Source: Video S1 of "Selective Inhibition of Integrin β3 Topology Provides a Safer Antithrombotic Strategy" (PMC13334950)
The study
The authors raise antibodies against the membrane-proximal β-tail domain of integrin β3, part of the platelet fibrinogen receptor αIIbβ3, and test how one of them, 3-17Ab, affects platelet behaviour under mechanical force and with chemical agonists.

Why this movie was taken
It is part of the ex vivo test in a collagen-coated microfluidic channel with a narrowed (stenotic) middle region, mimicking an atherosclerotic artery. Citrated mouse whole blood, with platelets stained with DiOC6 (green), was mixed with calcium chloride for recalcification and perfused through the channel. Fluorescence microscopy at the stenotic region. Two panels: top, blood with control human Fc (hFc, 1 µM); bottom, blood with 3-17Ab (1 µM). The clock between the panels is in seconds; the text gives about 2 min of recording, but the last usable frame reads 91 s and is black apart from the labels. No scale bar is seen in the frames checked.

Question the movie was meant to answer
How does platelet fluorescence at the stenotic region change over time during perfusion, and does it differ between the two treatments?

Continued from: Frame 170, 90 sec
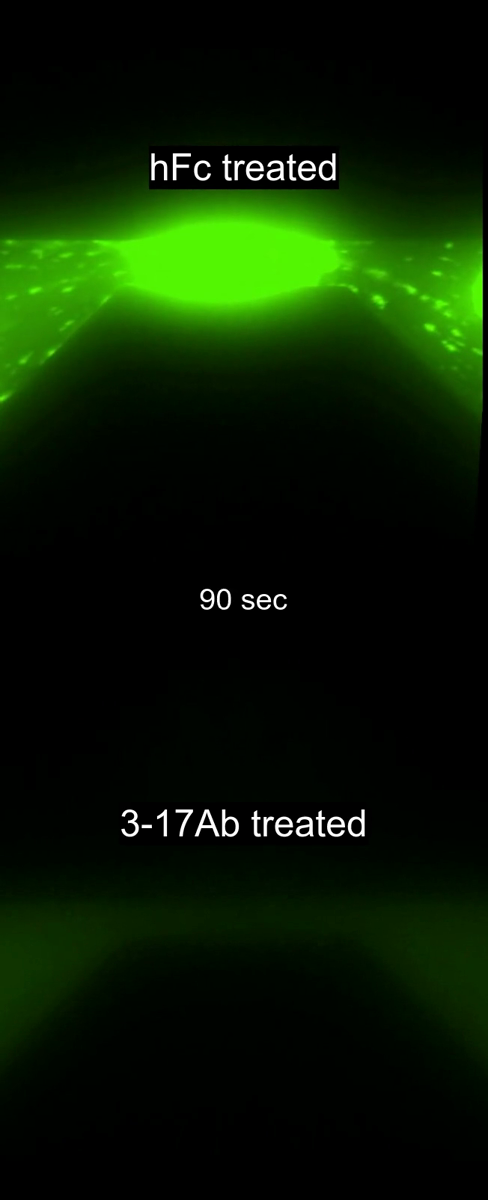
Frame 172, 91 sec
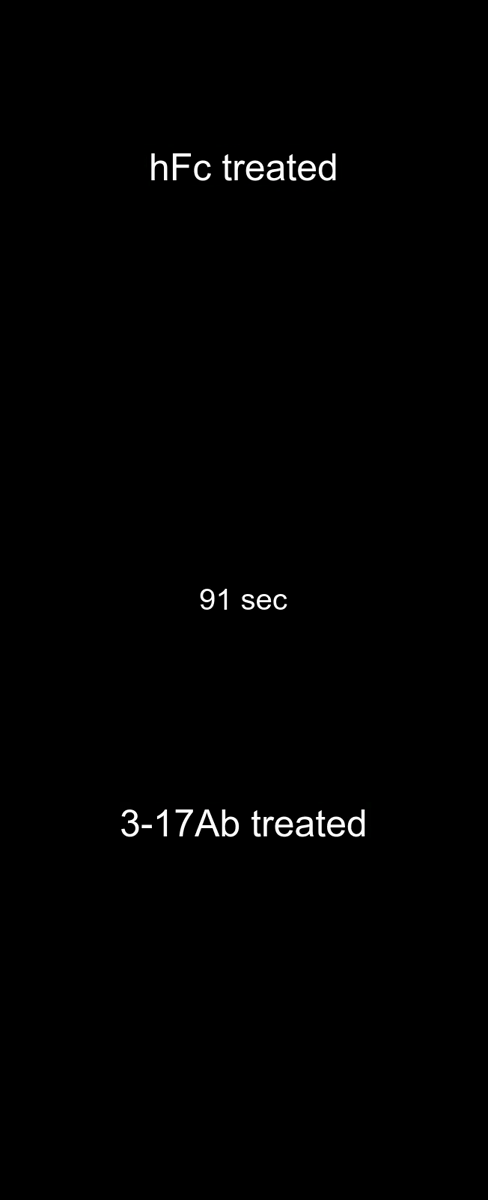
Neither platelet population can be read at 91 s, because the image data end here and only the labels remain. The hFc thrombus has not dissolved or broken away: the DiOC6 signal disappears within about a second from the bridging mass, the separate flank aggregates and even the suspended-cell haze in both samples, which no embolus, lysis or washout would do in two separate channels at once.

The last biological evidence is therefore from 90 s. By then, hFc platelets had gone from scattered adhesion to growing aggregates, an accelerating mass that bridged the throat at about 53 s, and a plateau, while 3-17Ab platelets had formed no visible aggregates. That contrast fits impaired αIIbβ3-dependent recruitment under shear. Whether the hFc thrombus later contracts or sheds pieces, or whether antibody-treated platelets aggregate late, cannot be judged, since the reported recording of about 2 min is not covered.

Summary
In this system, platelets probably adhere to collagen through von Willebrand factor–GPIbα and collagen receptors. Activated αIIbβ3 then bridges them to passing platelets, with released agonists and local thrombin reinforcing recruitment. These steps are known from other work; the movie shows only the resulting DiOC6 signal.

Under hFc, platelets flowed through without a clear thrombus until about 9 s. A wall speck present from the start became the first probable cluster at 11 s, and scattered adhesion was clear by 23 s. By 35 s, aggregates had grown in place and lengthened along the walls; by 46 s they were merging into wall thrombi. The inner-wall mass expanded abruptly after about 50 s and spanned the throat in projection by 53 s, while a ready-made aggregate lodged beside the throat at 52 s, probably an embolus. The mass grew until about 59 s; flank aggregates kept gaining more slowly until about 70 s, and a soft aggregate beside the throat compacted. Little changed after that to 90 s. Occlusion is likely but unproven, because flow was not measured.

Under 3-17Ab, platelets formed no clear aggregates, and the haze rose only slowly and smoothly.

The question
Platelet fluorescence at the stenosis rises strongly under hFc, from haze (0–9 s) to scattered aggregates (23–35 s), a throat-spanning mass (53 s) and a plateau (66–90 s). Mean throat signal is up about 80% by 35 s and 3.5-fold by 46 s, then saturates. Under 3-17Ab it is up about 14% at 35 s and 20% at 90 s, without spots. The first 9 s of drift is similar in both. The treatments therefore differ clearly in this recording, and the 35 and 66 s frames show it best.

As evidence for an antibody effect, the answer is partial. There is one channel per treatment, the 3-17Ab sample starts at about half the brightness and softer, and its flow is unverified. Saturation prevents measuring the hFc peak, and 91 s has no image data. The result fits impaired αIIbβ3-dependent recruitment but does not identify the mechanism.

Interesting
1. The hFc inner-wall thrombus closes the gap abruptly, between about 50 and 53 s, just as a large aggregate lodges beside the throat within about a second. Narrowing may raise shear and von Willebrand factor capture, or travelling aggregates may be trapped. The timing is clear, the cause and flow direction uncertain. Faster imaging with flow tracers, with and without GPIbα–von Willebrand factor blockade, would help.

2. Flank aggregates go on growing for some 15 s after the throat is bridged, then stall. That suggests residual flow at first and a supply that fades later, rather than instant occlusion. I am moderately confident; local inactivation could also contribute. Tracer beads and pressure would test supply, as would perfusing an open parallel branch. The compacting cloud may be a contracting aggregate; refocusing through depth, with and without myosin inhibition, would tell contraction from settling.

3. Under 3-17Ab, even the small wall spots seen under hFc are missing. Spots like those at 35 s should still show at half the brightness and with moderate blur, so the dimmer start alone probably does not explain it. The antibody may impair stable adhesion or the first recruitment steps, as well as later growth. Confidence is moderate for small aggregates and low for single platelets, which could be hidden in the slowly rising haze. Matched staining, confocal imaging after rinsing, and comparison with an established αIIbβ3 blocker would separate adhesion from bridging.

